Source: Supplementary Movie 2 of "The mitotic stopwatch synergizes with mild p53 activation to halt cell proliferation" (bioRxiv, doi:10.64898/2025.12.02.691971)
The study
The authors use a CRISPR/Cas9 screen in cultured human RPE1 cells to look for essential genes whose knockout affects proliferation differently depending on whether the mitotic stopwatch works, then examine selected genes by live imaging.

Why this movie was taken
To look closely at dividing cells after knockout of one candidate, ELP3, a subunit of the elongator complex, best known for tRNA modification. Top row: three control cells (No gRNA). Bottom row: three cells with inducible ELP3 knockout (ELP3 iKO), 3 days after Cas9 induction. According to the related figure, both have an intact stopwatch (wild-type USP28). Cyan: Hoechst 33342, DNA/chromatin. Magenta: SiR-tubulin, microtubules. Spinning-disk confocal, maximum projections of 4 planes 2.7 µm apart, one time point every 7 min. The printed clock runs from -7 to 70 min, with 0 at prometaphase onset. Scale bar 10 µm.

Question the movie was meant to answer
Does loss of ELP3 change how the spindle and chromosomes behave during mitosis, or its timing, compared with control cells?

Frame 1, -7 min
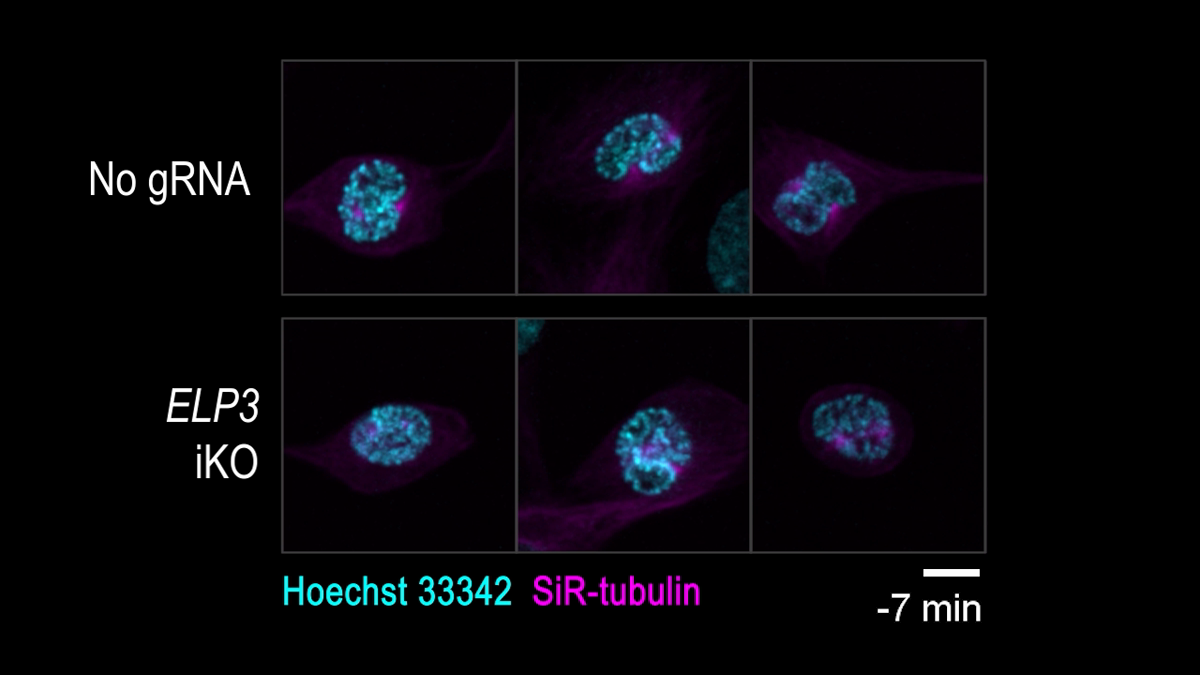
All six RPE1 cells are in prophase, preparing to turn an interphase microtubule network into a spindle. Normally, condensin compacts the chromosomes while the duplicated centrosomes separate and nucleate more microtubules. Nuclear envelope breakdown then lets these microtubules capture kinetochores, and the spindle checkpoint holds off anaphase until every kinetochore is attached. From other work, the stopwatch reads the length of this process: in an overlong mitosis, 53BP1, USP28 and p53 form complexes that daughters inherit and that can stop them from proliferating. ELP3 is the catalytic subunit of elongator, which modifies wobble uridines in tRNAs and so supports translation. Its loss could therefore disturb mitosis indirectly, through poorly made proteins, or through a less established role on microtubules; three days of knockout leaves time for either.

In both rows, Hoechst shows chromatin condensed into bright clumps, unlike the smoother, dimmer nucleus of a control neighbour. SiR-tubulin concentrates in foci against or over the nuclei, often where the nucleus is indented, most likely centrosomes already moving apart. The chromatin still keeps a nuclear outline, so the envelope is probably intact. Most cells remain spread or tapered, while one knockout cell is already round. Nothing here yet separates the genotypes: ELP3-depleted cells can enter mitosis and build microtubule asters.

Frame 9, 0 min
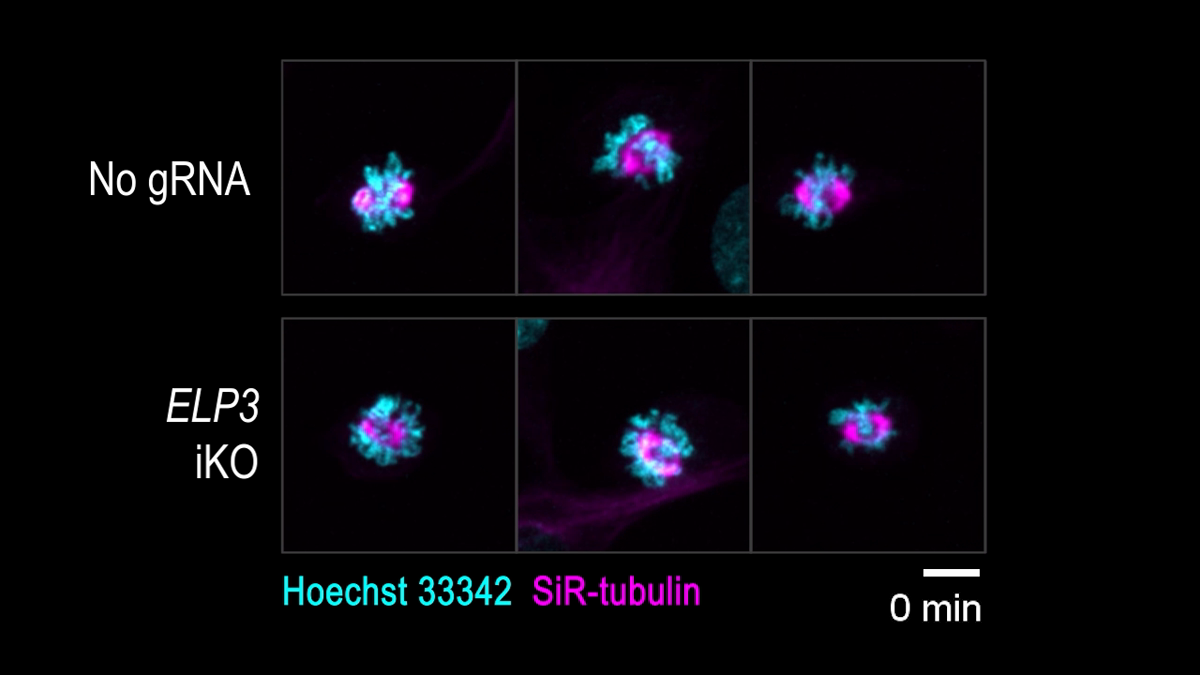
All six cells have entered prometaphase: their nuclear envelopes have almost certainly broken down, and microtubules from the two centrosomes now reach the chromosomes. The smooth nuclear outline is gone. Hoechst shows condensed chromosomes drawn into a smaller cluster with arms splayed outward, in several cells ringing the young spindle. In other cells, this rosette arises as kinetochores engage spindle microtubules while chromokinesins push the arms outward. SiR-tubulin has faded from the cytoplasm and brightened strongly in two compact masses, so the interphase network has been taken down in favour of dense, short-lived spindle microtubules. Neighbouring interphase cells keep their fibres.

ELP3-depleted cells make this switch too, each with what looks like two poles. Their poles seem somewhat closer together, and the first cell's spindle is dimmer than the controls', but viewing angle and up to 7 min of uncertainty in breakdown time could explain this. The shared onset reflects clock alignment, so timing can be compared only from here.

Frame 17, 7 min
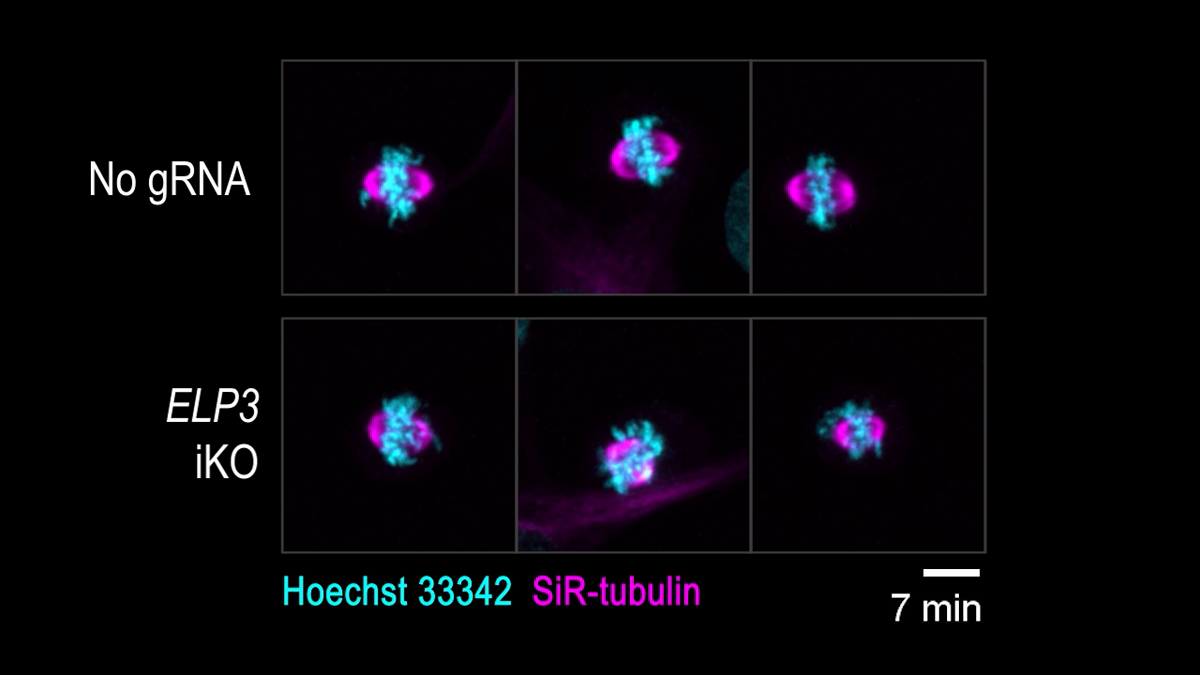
All six cells are turning the prometaphase rosette into a bipolar array, and the controls are further along. Their spindles have lengthened, probably as kinesin-5 (Eg5) slides antiparallel microtubules apart. Hoechst shows chromosomes gathering across the middle, almost a plate in the third cell, while the first still has chromatin near one pole. Such gathering normally combines kinetochore motors such as CENP-E, attachment to both poles and chromokinesin pushing on the arms. Any unattached kinetochores should keep the checkpoint active.

The first ELP3-depleted cell follows a similar path: its poles have moved apart and SiR-tubulin has brightened, so its earlier dim spindle looks like a matter of stage or angle. The other two keep short spindles with chromosomes still spread around them, some off to one side in the third. Slower pole separation or congression is possible, but spindle tilt, small cell number and 7-min sampling could produce the same lag. No cell has entered anaphase, so mitotic duration remains open.

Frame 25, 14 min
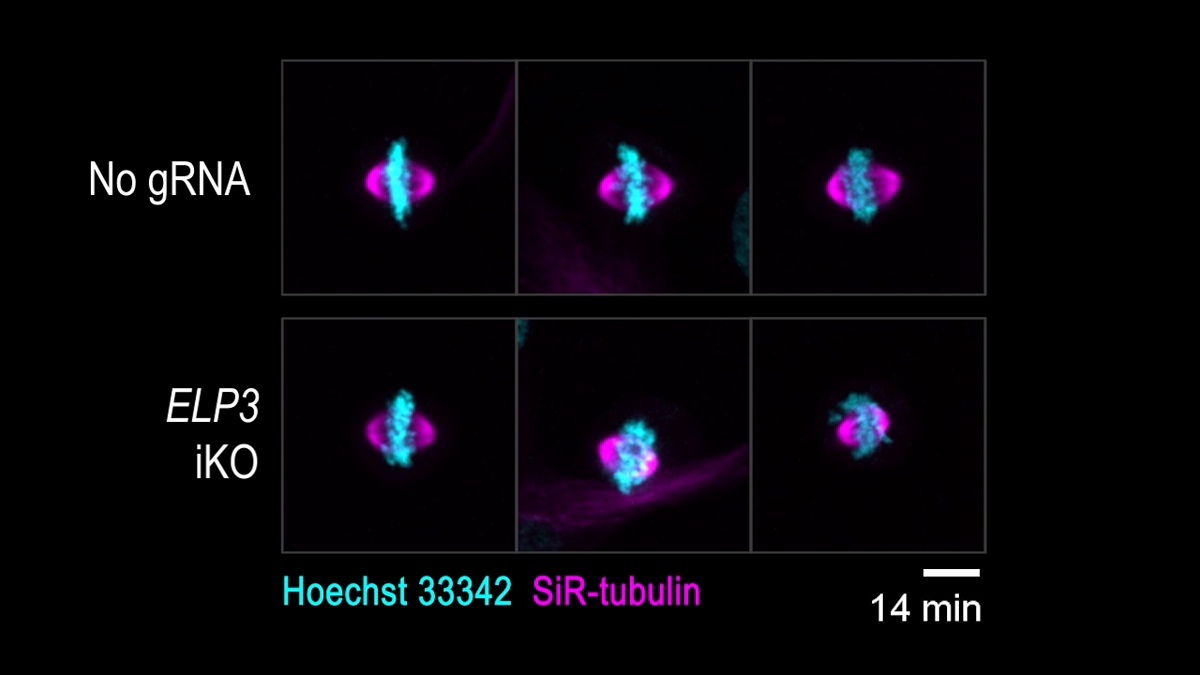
Chromosome congression is nearly finished in the controls: kinetochore-microtubule forces now hold most chromosomes midway between two focused poles. The first control has a tight metaphase plate, and the second a plate with a little chromatin still to one side. The third control's plate has become broader than at 7 min, probably because it has tilted, although the first moments of sister separation cannot be excluded; no cell shows two clearly separated chromatid masses.

The first ELP3-depleted cell has also aligned its chromosomes, so ELP3 loss does not block congression outright. The second has drawn its chromosomes closer, but they still form a ring over a short spindle, which may be seen partly end-on. The third keeps a short spindle with chromosomes curving around one side and stray arms outside. This persistence strengthens the case for slow pole separation or congression, with the checkpoint probably still active, but two of three cells cannot establish it.

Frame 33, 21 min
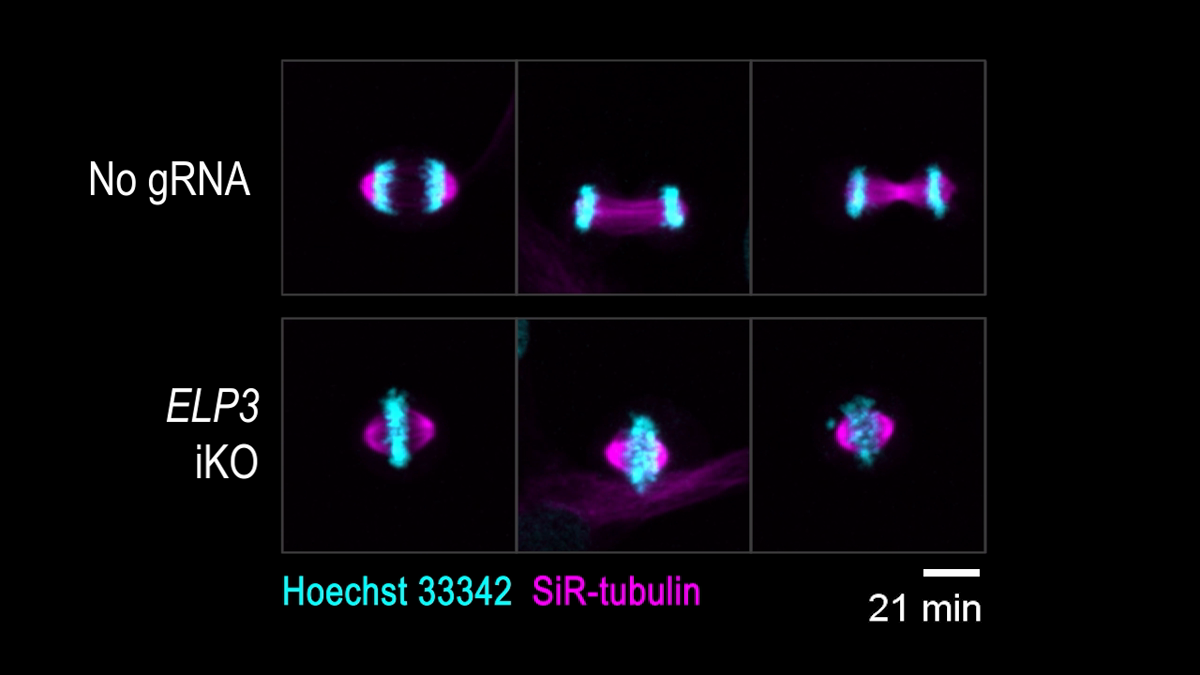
All three controls have passed the spindle checkpoint and begun anaphase between 14 and 21 min. Normally, once the last kinetochore attaches, APC/C-Cdc20 destroys securin and cyclin B, freeing separase to cut cohesin. The first control's sister chromatids lie near the poles with arms trailing. In the second, the sets are farther apart, with SiR-tubulin marking a central spindle between them. The third's microtubules narrow at the middle, probably bundled by an ingressing cleavage furrow; being the most advanced, it may already have been starting to separate at 14 min.

No ELP3-depleted cell has separated its chromatids. The first keeps a tight plate, so either a few attachments still sustain the checkpoint or APC/C activation is slow. The second has turned its ring into a rough plate, whereas the third still has scattered chromosomes, one beside a pole. A delay now appears in all three, though 21 min is far below the mitotic durations reported to arrest daughters, about 90 min in early work [PMC10702821] and about 150 min for lasting arrest of RPE1 daughters in a later study [PMC12550545].

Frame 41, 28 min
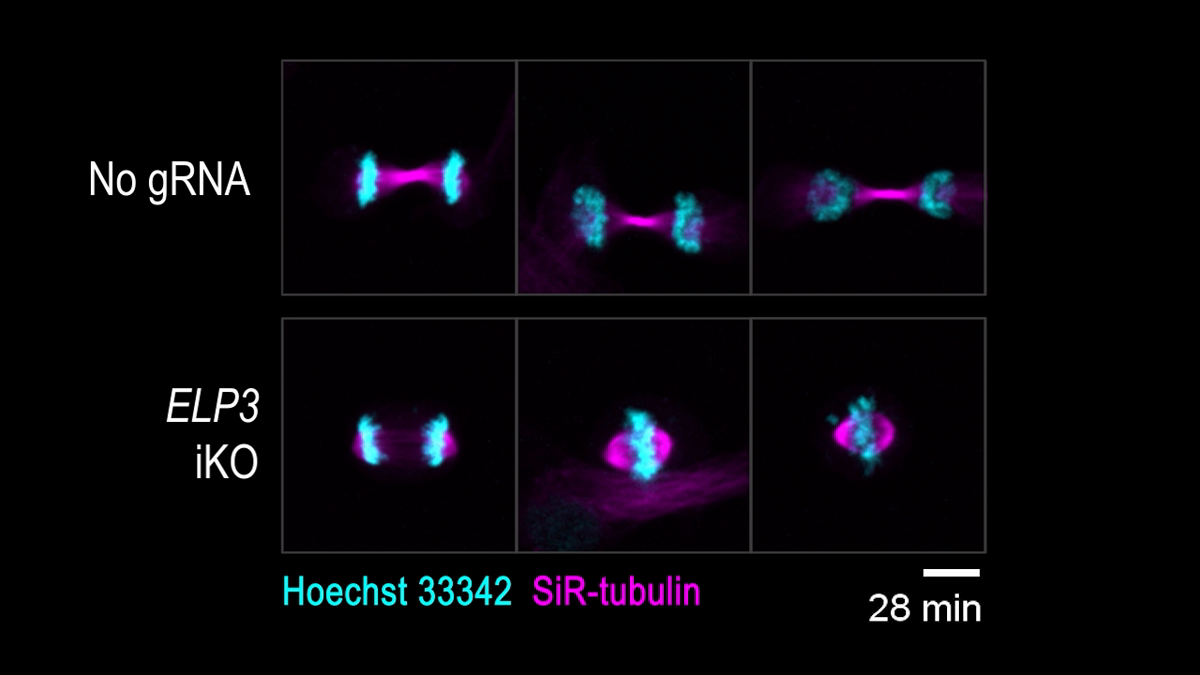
The controls are leaving mitosis. As Cdk1 activity falls, antiparallel microtubules are normally bundled by PRC1 and centralspindlin while an actomyosin furrow closes around them. SiR-tubulin shows that bundle pinched in the first control and compacted to a thin bridge in the other two, whose chromatin has become dimmer, broader and rounder, as expected when chromosomes decondense and nuclear envelopes reform.

The first ELP3-depleted cell has now entered anaphase, with two well-separated chromatid sets and faint microtubules between them. It therefore satisfied the checkpoint and cleaved cohesin about one frame after the controls, a lag close to the sampling limit. A faint Hoechst speck near its midzone is too weak to call a lagging chromosome.

The second has tightened its plate without dividing. The third has gathered more chromosomes between its closely spaced poles, yet one remains beside a pole. Such a chromosome probably lacks stable attachment to both poles, enough to sustain the checkpoint. Congression is thus slow rather than stopped, and the delay varies between cells.

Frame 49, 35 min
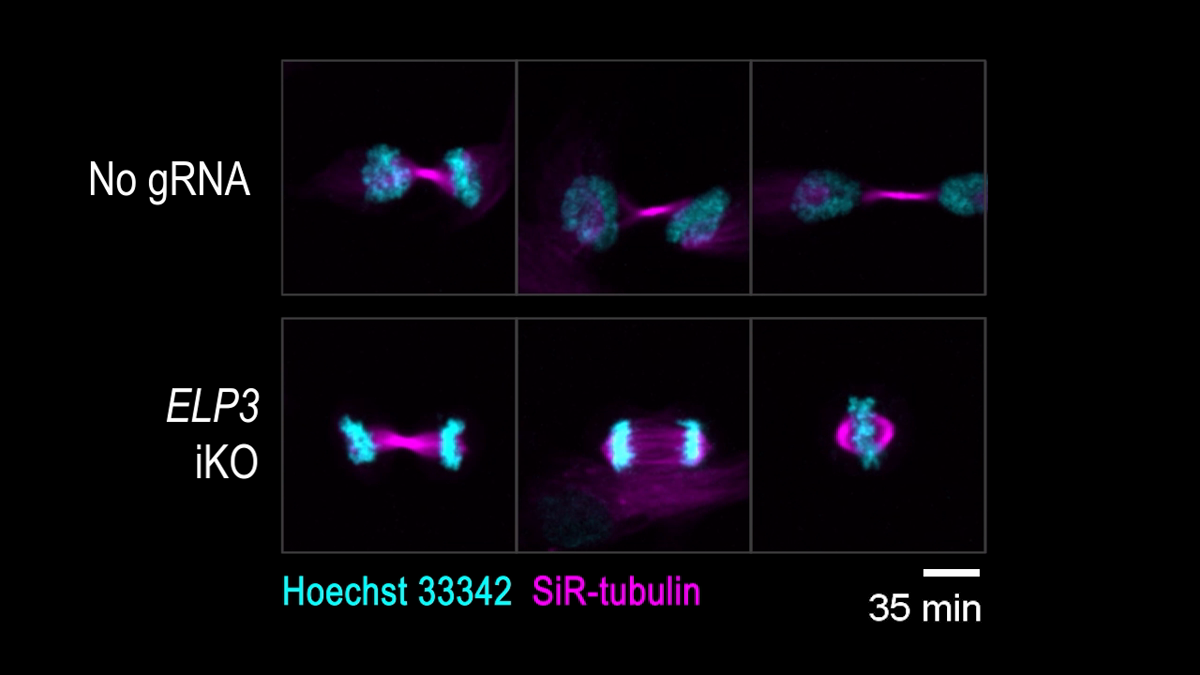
The second ELP3-depleted cell has now satisfied its checkpoint and entered anaphase: two compact chromatid sets lie apart with no visible bridge, joined by parallel microtubule bundles. Its slow congression therefore still ended in apparently clean segregation. In the first, a furrow has probably pinched the central spindle, matching the first control at 28 min. That cell went from separated chromatids to a narrowed midzone in about one frame, as the control did, so the lost time seems to lie before anaphase rather than in mitotic exit.

The third remains in mitosis on a short spindle. The chromosome beside its pole is no longer visible there and has probably joined the plate, although it could be hidden in the projection. The plate is still ragged, so some kinetochores may remain unattached, or APC/C may not yet have destroyed enough securin and cyclin B.

The control daughters are returning to interphase: their chromatin is broader and dimmer, cytoplasmic microtubules are regrowing, most clearly in the second, and thin intercellular bridges still link the second and third pairs.

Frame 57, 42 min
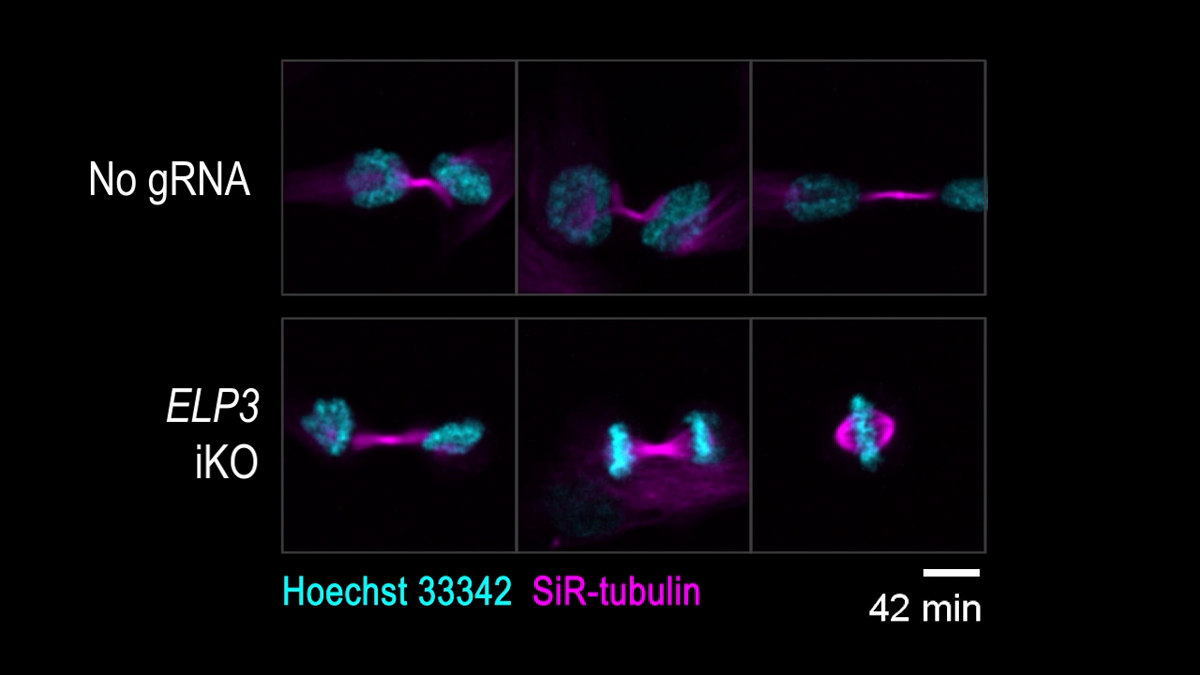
The third ELP3-depleted cell is still in metaphase at 42 min, at least twice as long as the controls took to reach anaphase. Its chromosomes now form a narrower plate, with no obvious chromosome left beside a pole, so most kinetochores are probably attached to both poles. The remaining hold could come from a few weak attachments or from slow cyclin B and securin destruction. Its spindle stays short, suggesting altered microtubule growth or sliding forces, or tilt. SiR-tubulin can itself stabilise microtubules, but the controls carry it too.

The other two knockout cells are exiting at roughly control pace. In the second, the furrow has probably squeezed the central spindle into a waist one frame after anaphase. In the first, the bundle has thinned to a bridge and chromatin is broadening, which supports a delay lying mainly before anaphase.

Control nuclei keep expanding; the first two pairs' bridges now bend, probably as daughters respread, with no sign yet of abscission.

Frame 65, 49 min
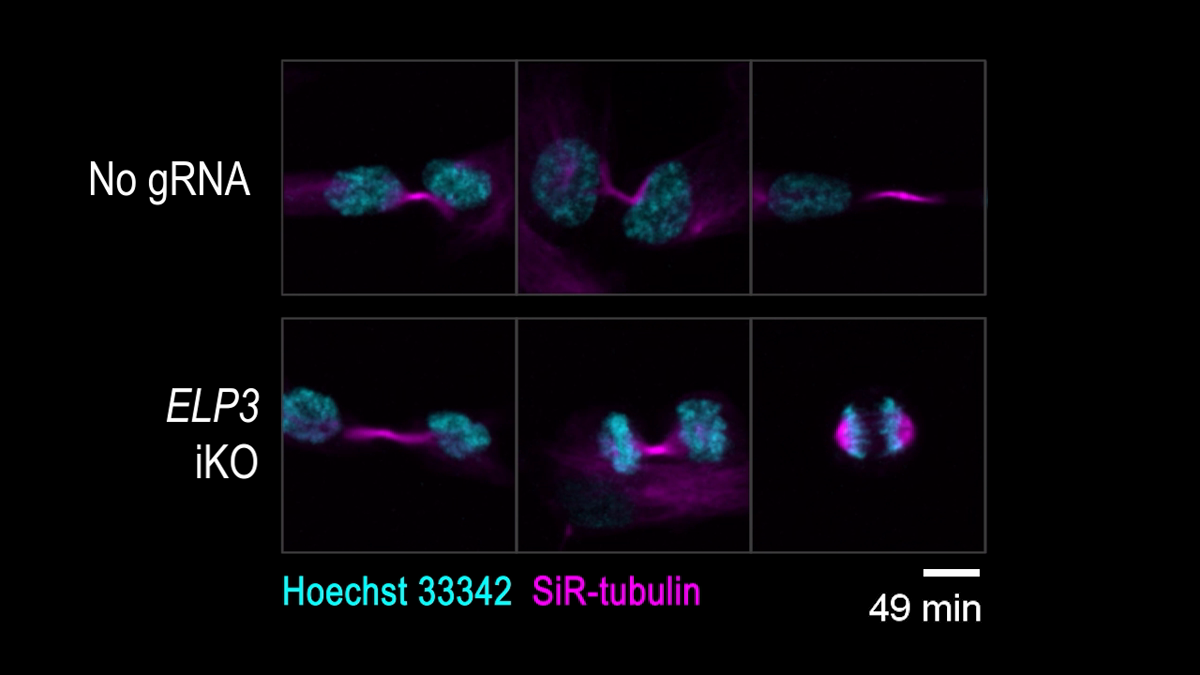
The third ELP3-depleted cell has now satisfied its checkpoint and entered anaphase, 42 to 49 min after prometaphase onset. Separase has presumably cut its cohesin, and kinetochore fibres shortening toward the poles have drawn apart two chromatid sets, whose arms trail into the gap. SiR-tubulin is concentrated at the poles, much as in the first control at 21 min. The short spindle was therefore slow but able to segregate chromosomes; no lagging chromosome is clear, though the trailing arms could hide one.

All three knockout cells have now separated their chromatids, within 21–28, 28–35 and 42–49 min, against about 14–21 min in controls. That suggests a variable delay before anaphase, still far below the stopwatch threshold. In other work, though, moderate delays can add up over successive generations.

The second knockout cell's chromatin is broadening beside a narrowing bridge, and the first's nuclei are rounding. Control nuclei are becoming smooth ovals, their bridges still visible; one daughter of the third pair has moved out of view.

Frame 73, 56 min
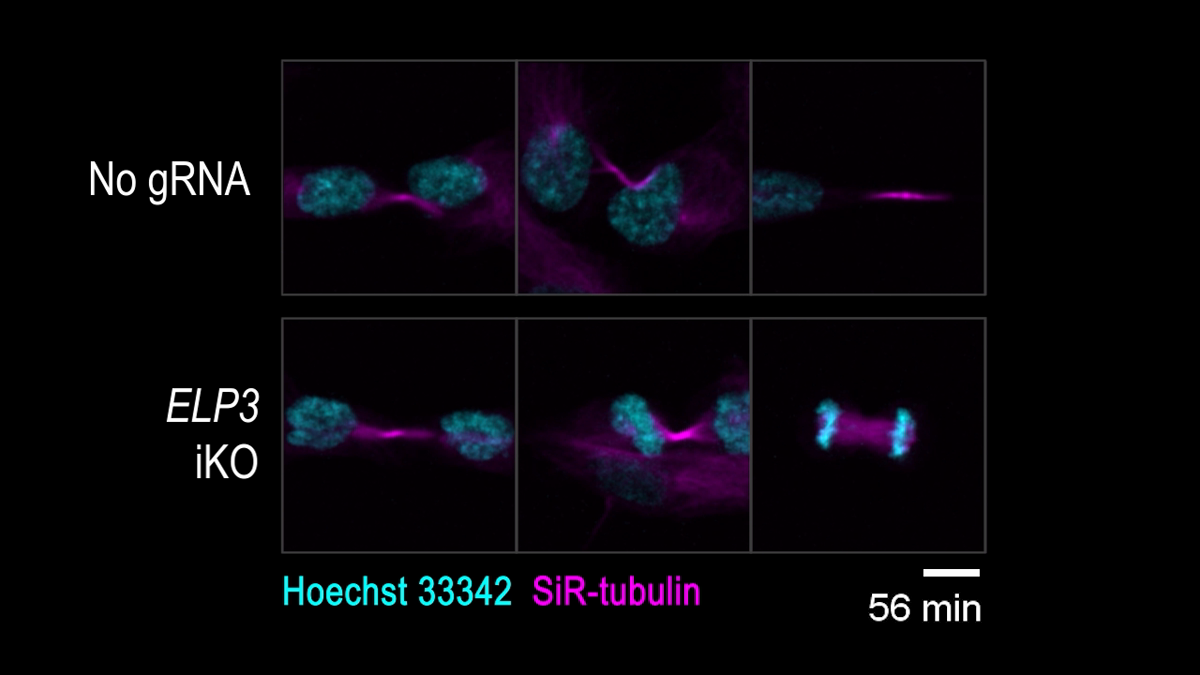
The third ELP3-depleted cell has moved from early to late anaphase. Its chromatid sets have gone from about 7 to 13.5 µm apart, roughly the pole-to-pole distance at 49 min, so movement to the poles has probably been joined by spindle elongation. SiR-tubulin has drained from the poles into a broad central spindle, where kinesin motors normally slide antiparallel microtubules apart and PRC1 crosslinks them. The trailing arms have retracted into two compact bars with no visible chromatin between them, which weakens the concern about a hidden lagging chromosome. Even after the longest delay and with a short spindle, segregation took about one frame, again placing the lost time mainly before anaphase.

The second knockout pair has moved apart on a bent bridge as its chromatin rounds, and the first pair's nuclei have broadened, one with a cleft, a shape also possible in normal reforming nuclei. The first control's bridge is dimmer but unbroken; a bridge rising or sinking between the widely spaced optical planes would dim in this way too, so the change alone does not show microtubule loss. Control bridges still look continuous, so abscission is not evident.

